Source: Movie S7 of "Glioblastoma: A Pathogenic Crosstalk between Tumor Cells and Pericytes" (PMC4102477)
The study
The authors use mouse xenografts, brain slices and co-cultures to examine how human glioblastoma cells interact with pericytes, the contractile cells on the outer wall of brain capillaries.

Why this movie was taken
It is a magnified detail of a longer time-lapse (Movie S4) of U87 human glioblastoma cells added to isolated mouse brain pericytes, which had been plated about 48 h earlier on a deformable silicone sheet coated with human laminin. No Cdc42 inhibition is mentioned for this movie. Grey is transmitted-light DIC; in this system, wrinkles in the silicone report cell contractile force. Magenta is Far Red dextran, loaded into the U87 cells before co-culture; the pericytes are unlabelled. Single panel, confocal fluorescence and DIC collected together, 10 min between frames, 1 h 40 min in total; no clock or scale bar is visible in the frames supplied. Author marks: white arrowheads, the dextran-labelled U87 cell; white arrows, an adjacent pericyte; yellow arrowheads and asterisks, other places the authors point to.

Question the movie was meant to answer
How do a labelled tumor cell and a neighbouring pericyte behave over time when in close proximity, and where is the dextran signal found?

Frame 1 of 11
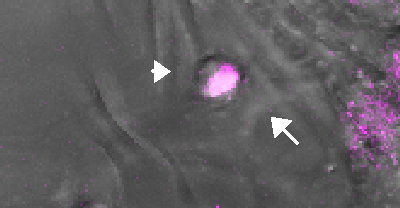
A rounded U87 glioblastoma cell sits beside a spread brain pericyte at the start of the recording, and the bright dextran signal of this pair is confined to the tumor cell. Pericytes normally wrap capillaries and use actomyosin to adjust vessel tone; on laminin-coated silicone, that same pull buckles the sheet, so wrinkles serve as a rough force gauge. The long folds and streaks around the pair suggest that cells here are already exerting tension, although DIC alone does not cleanly separate wrinkles from the edges of thin, flat pericytes, or show which cell makes each fold.

The U87 cell is compact and refractile, with no obvious protrusion. In the parent movie it was drawn out with thin processes about 40 min earlier, so it has recently retracted rather than not yet spread. Its dextran fills much of the body but lies off-centre. Dextran is too large and polar to cross intact membrane, so it probably sits in endocytic vesicles, though the loading route isn't given. Signal appearing in the unlabelled pericyte would therefore suggest transfer through a bridge, fusion, or uptake of released material. The nearby granular mass, with weaker, speckled signal, is the edge of a large cluster of dextran-labelled cells, presumably U87. The test is whether the pair make contact, deform the sheet, or exchange label.

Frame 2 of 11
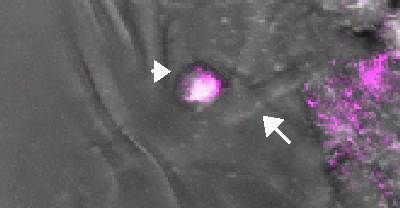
The pericyte and the sheet beneath it are being rearranged, while the U87 cell stays round and seems to be carried along rather than crawling. Within 10 min the tumor cell is displaced by about two-thirds of its own diameter without a clear protrusion, and the nearby streaks and the granular mass move the same general way. The long fold and the sheet beyond it hardly shift, so this is local movement, not stage drift. It fits a compliant sheet being pulled by attached cells.

Next to the tumor cell, the oblique streaks give way to a ridge running from the pericyte toward the mass, whose edge has advanced further than the U87 cell and now lies closer to the pair. If the ridge is a pericyte edge or process, its actomyosin could be pulling along that line. If it is a silicone fold, the pull is more likely across it, because wrinkles usually lie perpendicular to cell traction (PMC9010416). The labelled cluster behind the mass may be pulling too.

Bright dextran remains inside the U87 cell. The few faint specks over the pericyte match the scattered background, so there is no evidence of transfer yet.

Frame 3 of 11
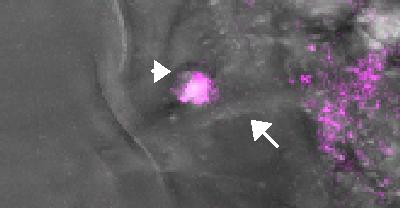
The sheet is now being deformed locally, which stage drift cannot explain: the upper part of the long fold has swung toward the U87 cell and several parallel streaks have given way to one curved fold, while its lower part barely moved. Tension has probably been redistributed by actomyosin contraction in the attached pericytes, though a retracting pericyte edge could look similar and the cell doing the pulling can't be identified.

The marked pericyte's ridge has become a smoother arc passing just beneath the U87 cell, narrowing the gap between them. That is close proximity, but no membrane contact is resolved. The tumor cell's dark, refractile rim has weakened, so it may be starting to flatten, or focus may have shifted as the sheet buckled.

Dextran remains concentrated in the U87 cell, with no signal building along the arc. New specks near the granular mass lie on the far side of the pericyte from the U87 cell, and the mass's brightest patch has broken up, so they probably reflect the mass moving or changing focus rather than transfer from this cell.

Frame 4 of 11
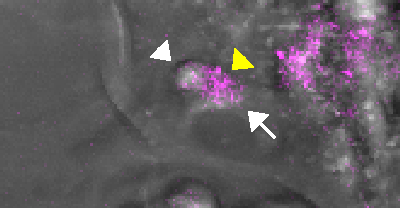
The U87 cell's dextran has moved out of its compact store and now lies toward the pericyte, the first real sign of an exchange or a shape change between them. Within 10 min the single deposit has become a broader, granular patch beside the round refractile body, which has shrunk to about three-quarters of its former diameter and keeps only scattered signal. The patch reaches and partly overlies the pericyte's arc, now more sharply curved.

Either the tumor cell has pushed a broad, dextran-filled protrusion against or over the pericyte, or its contents have begun entering the pericyte through a bridge or local fusion. Overlap in projection cannot separate these, because no membrane is resolved. Dextran sitting beside a mostly unlabelled body is also seen in other U87 cells of the parent movie, so this layout alone does not require the pericyte. A focus shift could not explain the label's displacement. The granular mass, though closer, remains separated by a largely unlabelled gap, making it a less likely source.

The sheet is also newly loaded from the opposite side: rounded, partly labelled cells have appeared there, the edge of a clump that arrives within this interval in the parent movie, and a broad arched fold now runs between them and the pair. Their arrival may have helped rearrange the folds.

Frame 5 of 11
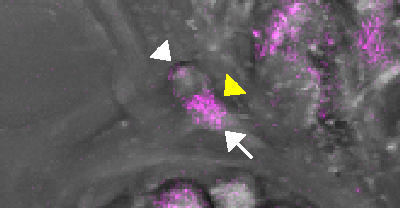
The dextran-rich region stays displaced from the U87 cell's refractile body and now lies farther from it, so last interval's shift was not a momentary focus change. The two form an elongated, oblique unit: the body, now paler, keeps a thin, patchy rim of label, while most dextran lies in a tighter patch pointing along the marked pericyte. The patch covers about a fifth less area without a gain in total signal, so label has been gathered together rather than added.

The patch overlies about two-thirds of the grey ridge at the marked pericyte, and only the ridge's far end continues unlabelled. That overlap fits a tumor-cell protrusion lying on the pericyte as well as dextran already inside it. The unlabelled end argues against free cytoplasmic mixing, but vesicle-bound dextran would spread slowly even after fusion, so transfer remains possible.

The pericyte's sharp arc has flattened into this shallower ridge, and the folds beside the pair have changed again. Realigned pericyte tension could be turning the pair, or the U87 cell could be extending along the pericyte; the frames do not separate these. More rounded cells of the newly arrived clump now lie beyond the arched fold.

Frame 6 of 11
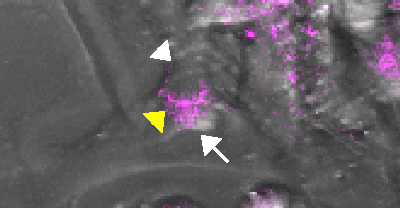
The U87 cell has lost its rounded outline within 10 min, and its dextran has been remodelled into a broader cup with two short, uneven horns. The horns may trace what remains of the cell's flank around a dim, nearly unlabelled centre. The cell has probably flattened or collapsed against the pericyte, although tilting of the buckling sheet could also hide the refractile body.

A compact, bright unlabelled bulge now abuts the dextran at the marked pericyte. It could be pericyte cytoplasm gathering as that cell contracts, or the tumor cell's own displaced body. The label still stops sharply beside it, so close apposition is better supported than free mixing, and transfer remains unproven.

The sheet is under strongly altered tension: the long fold is sharper, its upper part has swung away from the pair, and fine ripples lie between them and the granular mass. Neighbouring cells have shifted in different directions, so traction from several attached cells, not just this pericyte, probably contributes.

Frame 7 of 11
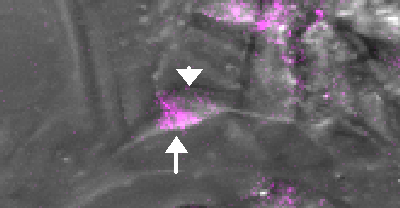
The pericyte and U87 cell have been drawn into one spindle-shaped unit, and its dextran now packs into a bright wedge along the pericyte-facing edge. The unit tapers into thin, straight strands, one toward the granular mass and one the opposite way, as expected of a contractile cell stretched between anchorages. The strands could be pericyte processes or taut folds in the silicone.

The unlabelled bulge is no longer distinct. Label overlies the bright DIC body where the authors now mark the pericyte, weakening the earlier sharp boundary between them. Dextran may therefore have entered the pericyte, or the U87 cell may be flattened over it. The far part of the spindle is still grey with only sparse specks, so the label has not spread evenly through one shared cytoplasm.

The right-hand horn has faded into scattered signal while the left persists, suggesting that the tumor cell's outer flank is collapsing toward the pericyte. The long fold has straightened and softened, so tension on the sheet has shifted again.

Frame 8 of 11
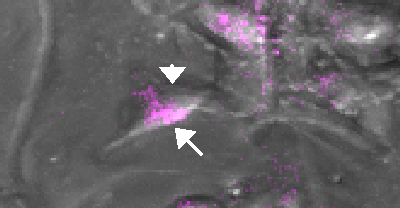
The pericyte and U87 cell remain one compact spindle, but its load on the sheet has changed. The strand toward the granular mass, straight and taut before, is now fainter and kinked, while the opposite one stays straight and well defined. The spindle's mass-side tip has drawn back, yet the granular mass has moved the same way by a similar amount, so the gap between them is almost unchanged. The kink therefore does not show that the pair pulled free: the strand may have slackened, or a silicone fold may have changed shape. Fine ripples beside the pair have largely smoothed out, the long fold has bowed away in that same direction, and new arcs have formed beneath the mass, suggesting that strong local tension now lies there.

Dextran forms a dense band on the bright DIC ridge, reaching nearer its mass-side tip. The labelled area has hardly changed and the grey tip has shortened, so this need not mean label is flowing into the pericyte. The outer strand and upper flank remain almost unlabelled, and one tumor-cell horn persists, fainter and ragged. Dextran stays compartmentalised; transfer and a flattened, overlying U87 cell both remain possible.

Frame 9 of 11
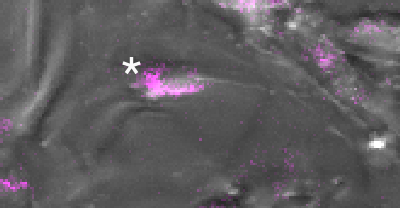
The spindle has lost its clear anchorage on the side away from the granular mass, and the pair has swung round to line up with the strand that remains. The long outer strand is gone, leaving a short grey stub, so that process has probably detached and recoiled under actomyosin tension, though a silicone fold flattening out would look similar. The mass-side strand is thin and straight again, so the slackening I inferred there was not a lasting release. New curved folds lie between the pair and the long fold, and the arcs beneath the mass have given way to oblique lines, so tension is still being redistributed across the sheet.

The tumor cell's ragged horn has shortened into the body. Dextran now runs along almost the whole lower edge, with sparse signal above a greyer centre. No separate U87 cell is distinguishable, and the authors now place a single asterisk here. That makes a merged cell or transfer more plausible, but a U87 cell wrapped closely around the pericyte still fits.

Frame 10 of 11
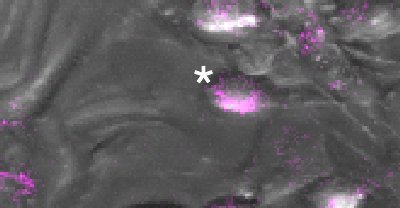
The pair has let go of its stretched shape and recoiled toward the granular mass, rounding up into a short, thick oval within 10 min. The far-side process had already been lost, so tension through the mass-side strand was probably no longer opposed; only a faint, short trace of that strand remains. Stage drift does not explain the move, because the long fold and the labelled patch beyond it stay nearly in place while part of the mass shifts the opposite way, toward the pair. Broad arcs now run across the sheet behind the pair, as if the silicone is relaxing or being pulled by other cells.

Dextran occupies most of the oval, dense along the lower edge and sparse above. With one outline and no separate pericyte beside it, merging or transfer looks more plausible, but rounding also stacks label into a smaller area, and a U87 cell enclosing or hiding the pericyte fits too. Grey, unlabelled lobes now lie between the oval and the mass; whether they are pericyte or part of the mass is unclear.

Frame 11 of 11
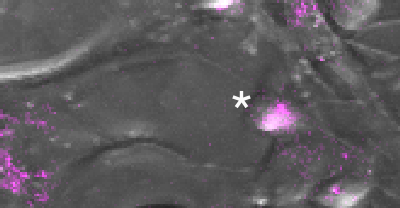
The joined U87-pericyte unit keeps rounding up, its oval shortening into a compact body with no clear process left, as expected when adhesions let go and cortical actomyosin draws a cell in. It is also displaced further, while the labelled cell and granular mass above it move the opposite way and the labelled cell below barely shifts, so stage drift cannot explain this. That divergence weakens my earlier idea that the mass-side strand alone was pulling the pair in. The grey lobes that lay between them have gone, probably drawn away with the mass or flattened. The long fold swings sharply across the sheet and another arc deepens, so attached neighbours probably still exert traction.

Dextran fills most of the body, densest in a core with a short peak and a thin grey margin. The movie ends with one labelled outline and no separate pericyte beside it: consistent with fusion or transfer, but engulfment, overlap or pericyte detachment also fit without a pericyte marker.

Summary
Pericytes pull on their substrate through actomyosin, and folds in the silicone report that traction. Dextran cannot readily cross intact membranes, so it tracks the U87 cell's contents. At 0 min a round, labelled U87 cell lay beside a spread, unlabelled pericyte. Over the next 20 min the folds reorganised and the gap narrowed. By 30 min dextran had shifted from a shrinking refractile body toward the pericyte, as a granular patch, and a clump of other rounded cells had arrived nearby behind a new arched fold. By 50 min the tumor cell had lost its round outline, and label formed a horned cup against an unlabelled bulge. At 60–70 min the pair was a strand-tipped spindle, with dextran over the presumed pericyte body. The outer strand was gone by 80 min, and the unit shortened into an oval at 90 min and a compact, labelled body at 100 min. Folds kept changing throughout, so several attached cells probably loaded the sheet. Adhesion loss and cortical contraction probably drove the final rounding.

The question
The movie answers this partly. It supports close association followed by loss of two distinguishable cells. The label starts within the U87 cell (frame 1), extends toward and partly over the marked pericyte (frames 4–5), abuts an unlabelled bulge (frame 6), overlies the presumed pericyte body (frames 7–8), and ends in one outline marked by a single asterisk (frames 9–11). Label covers about half of that body at 60–70 min and about 85% at 100 min, but the body shrinks meanwhile and the labelled area does not grow, so the fuller labelling need not mean spread of dextran. Fusion or transfer is plausible: a review describes glioblastoma cells passing cytoplasm to pericytes and forming hybrids, citing earlier work on this interaction (PMC10177553). It is not shown here, because the pericyte has no marker, no membranes are resolved, and 10 min gaps leave identities uncertain. A U87 cell spreading over or engulfing the pericyte, or a pericyte detaching or flattening out of view, would also fit.

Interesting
First, dextran stays patchy and one-sided through frames 4–9 instead of filling the spindle. In the parent movie this U87 cell, before the recording starts, already carried its dextran as a patch beside grey, unlabelled cytoplasm and processes. Grey parts of the spindle are therefore not necessarily pericyte, and the label is probably held in vesicles. Imaging dextran with a lysosome marker and two membrane reporters, in z-stacks, would test this.

Second, the final body looks little larger than the original U87 cell: its refractile area is only about 5% greater. Simple fusion should add pericyte volume, so the pericyte may have been lost, or only part of it joined. Confidence is low, because projected area is not volume. Three-dimensional volumes and nuclear counts with species-specific markers would help.

Third, the unit spreads into a spindle and rounds within about 50 min, after its outer strand disappears. The parent movie shows the labelled cell rounding before this recording and drawing out into a spindle again within about 40 min after it, so the rounding looks reversible, which argues against death or a completed division. Adhesion failure under tension is more likely, though not measured. Traction microscopy with adhesion and myosin reporters, with and without blebbistatin, would test it.

